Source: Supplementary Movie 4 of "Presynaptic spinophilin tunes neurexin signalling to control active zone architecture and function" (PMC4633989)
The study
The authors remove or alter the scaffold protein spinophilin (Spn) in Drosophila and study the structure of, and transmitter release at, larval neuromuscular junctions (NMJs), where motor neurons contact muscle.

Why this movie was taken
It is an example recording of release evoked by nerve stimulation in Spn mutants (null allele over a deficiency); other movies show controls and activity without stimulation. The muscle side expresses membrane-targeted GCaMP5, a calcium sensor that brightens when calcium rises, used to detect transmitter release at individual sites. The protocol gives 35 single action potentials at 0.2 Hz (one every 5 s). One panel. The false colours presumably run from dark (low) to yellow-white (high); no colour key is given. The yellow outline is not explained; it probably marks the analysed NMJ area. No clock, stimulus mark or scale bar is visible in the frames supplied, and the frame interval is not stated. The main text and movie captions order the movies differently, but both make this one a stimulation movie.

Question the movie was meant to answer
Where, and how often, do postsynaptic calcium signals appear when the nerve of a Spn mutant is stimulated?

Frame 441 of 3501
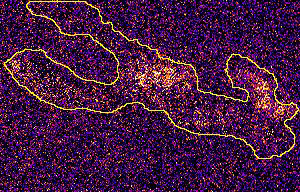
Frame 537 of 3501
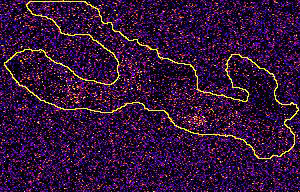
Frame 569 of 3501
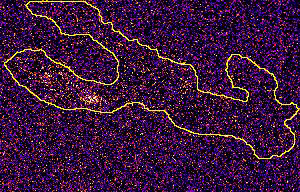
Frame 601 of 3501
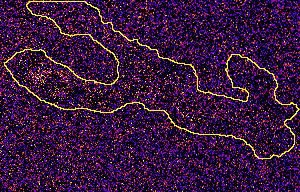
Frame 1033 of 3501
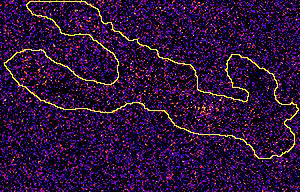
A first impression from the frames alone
Action-potential release and lone release are weighted to different parts of one arbor. Seen: the right-hand part of the centre and the hook answer every volley (441, 1041), while compact lone flashes come often from the lower left branch (500, 800, 1099, 1699, 2098, 2409, 2897). My earlier estimates gave the lower left branch about 15% of evoked signal but about a third of clear lone events, and the lower right end about 9% of evoked signal but almost no lone events. Known: evoked and spontaneous probabilities are uncorrelated between active zones at this synapse (PMC9846329). Inference: whole stretches of arbor, not only single zones, may differ in coupling to action potentials, or two motor inputs may be mixed. One junction cannot show whether spinophilin loss contributes.

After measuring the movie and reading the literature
Evoked and spontaneous release favour different arbor stretches
At one mutant fly nerve-muscle junction, stretches that answered all 35 nerve impulses were not the stretches with most spontaneous transmitter release per evoked signal; a mix of two motor axon types is the likeliest but untested cause, and one control junction shows a similar unevenness.

Two things cannot be settled here. No marker tells which axon made which bouton, and there is one mutant and one control junction, so neither axon identity nor any effect of spinophilin loss is tested.

What is seen is firm for one contrast. Impulses arrive every 100 frames. The hook answers 35 of 35 volleys and carries 26.5% of evoked signal; the lower left branch clearly answers 20 of 35 and carries 15%. Between volleys the lower left supplies 44 of 156 events and the hook 20.

The strongest check was in another file. Despite its caption, ncomms9362-s3 is the same Spn junction before stimulation: same outline, no volleys. There the lower left gives 69 of 238 events and the hook 32. After size correction the hook is 3.6 times more evoked-weighted than the lower left (95% interval 1.5-9.9; 4.4 with lone events). Their spontaneous events match in brightness, width and summed light, so focus does not explain it. The lower right claim is weaker: 3 and 8 faint, broad events.

The contrast has limits. Counting separate evoked peaks shrinks it to 1.9-3.2 fold, and the lower left then has more peaks than the hook at the wider spacing (70 v 58). Block by block the modes correlate weakly and positively (0.36 and 0.15). They are unequally weighted, not exclusive.

The cause is inferred. Both lower-left halves, left centre and mid stretch share a low ratio; right centre, hook and lower right a high one. A dim hook with strong evoked release resembles a phasic Is axon among tonic Ib boutons: muscle 4 has both, and Is sites release about 2.5 times more readily. But Is quanta should be larger, and hook events are not (p=0.85). Nor do hook and right centre significantly exceed the best control region (1.8, 0.81-4.7; 2.2, 0.98-5.0). I therefore put this at about 55%.

The main rival, about 35%, is variation within one axon. The evenly bright control spans 1.2 to 6.3 in the same measure, though its clearest contrast is significant in one of two tests.

The paper maps both modes per active zone (Fig. 7) but I found no comparison of stretches. Site-level mismatch and Ib/Is differences are known. What remains is a stretch-level case in one arbor. Dlg staining of several imaged junctions would decide.

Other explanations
1. Regional heterogeneity within one axon (about 35%). For: the evenly bright control spans 1.2-6.3, with evoked and spontaneous peak counts distributed differently (p=0.0003 and 0.007 at two spacings). Against: the control's axon identity is also unmarked; its clearest contrast is significant in one of two tests; the low-group regions of the mutant agree with each other (1.9-4.3).
2. Focus, sensor level or detection (main cause about 6%). For: LR events are faint (47 v 99) and wide (22 v about 14 px), so LR's lack of lone events is probably partly missed detection. Against, for hook v LL: equal amplitude (95 v 99), width and summed light.
3. Movement at each volley: a small dark crescent in LL (-2.6 v +59 units); does not touch the unstimulated counts, may add false evoked peaks in LL.
4. Chance clustering of a few sites (about 4%): site bootstrap excludes 1 for hook/LL; block Kruskal-Wallis p=1e-7 and 0.001, optimistic because neighbouring blocks are blurred. Evoked sites were not resampled.
5. Spinophilin loss: cannot be tested with 1 mutant and 1 control junction.

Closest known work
Nearest: PMC8752601 (opened, passages): spatial and quantitative mismatch of evoked and spontaneous release, and Is sites about 2.5x Ib release probability. Left as new here: only that the imbalance is visible between whole stretches of one Spn arbor, shown against its own unstimulated recording.
PMC9846329 (opened, passages): review, modes uncorrelated at single zones.
PMC10030884 (opened, passages): muscle 4 Ib boutons, same kind of assay; modes positively related at sites.
PMC9439677 (opened, passages): Is and Ib transmission separated; larger minis at Is.
PMC7424871 (opened, passages): muscle 4 has both inputs; weaker Dlg/SSR at Is.
PMC7772194 (opened, passages): review of tonic and phasic terminals.
PMC12034645 (opened, passages): hot spots and clusters of spontaneous sites; Ib only, one focal plane.
PMC4633989 (source, opened).

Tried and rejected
Noise as source of events: rejected, background peaks 40-100 fold rarer. Focus or sensor as sole cause: rejected for hook v LL, not for LR. Movement as sole cause: rejected. Effect only under stimulation: rejected. Larger quanta in the hook, expected for Is: not found (p=0.85). My earlier statement that the mutant's high group lies above the control range: withdrawn, not significant for hook or right centre once display scale is removed. Volley correlations and decay: do not separate two inputs. Upper left as purely spontaneous (0.1% evoked, 20 + 14 events): left open, dim and near background. Search for a proximal-distal gradient paper: no direct match.

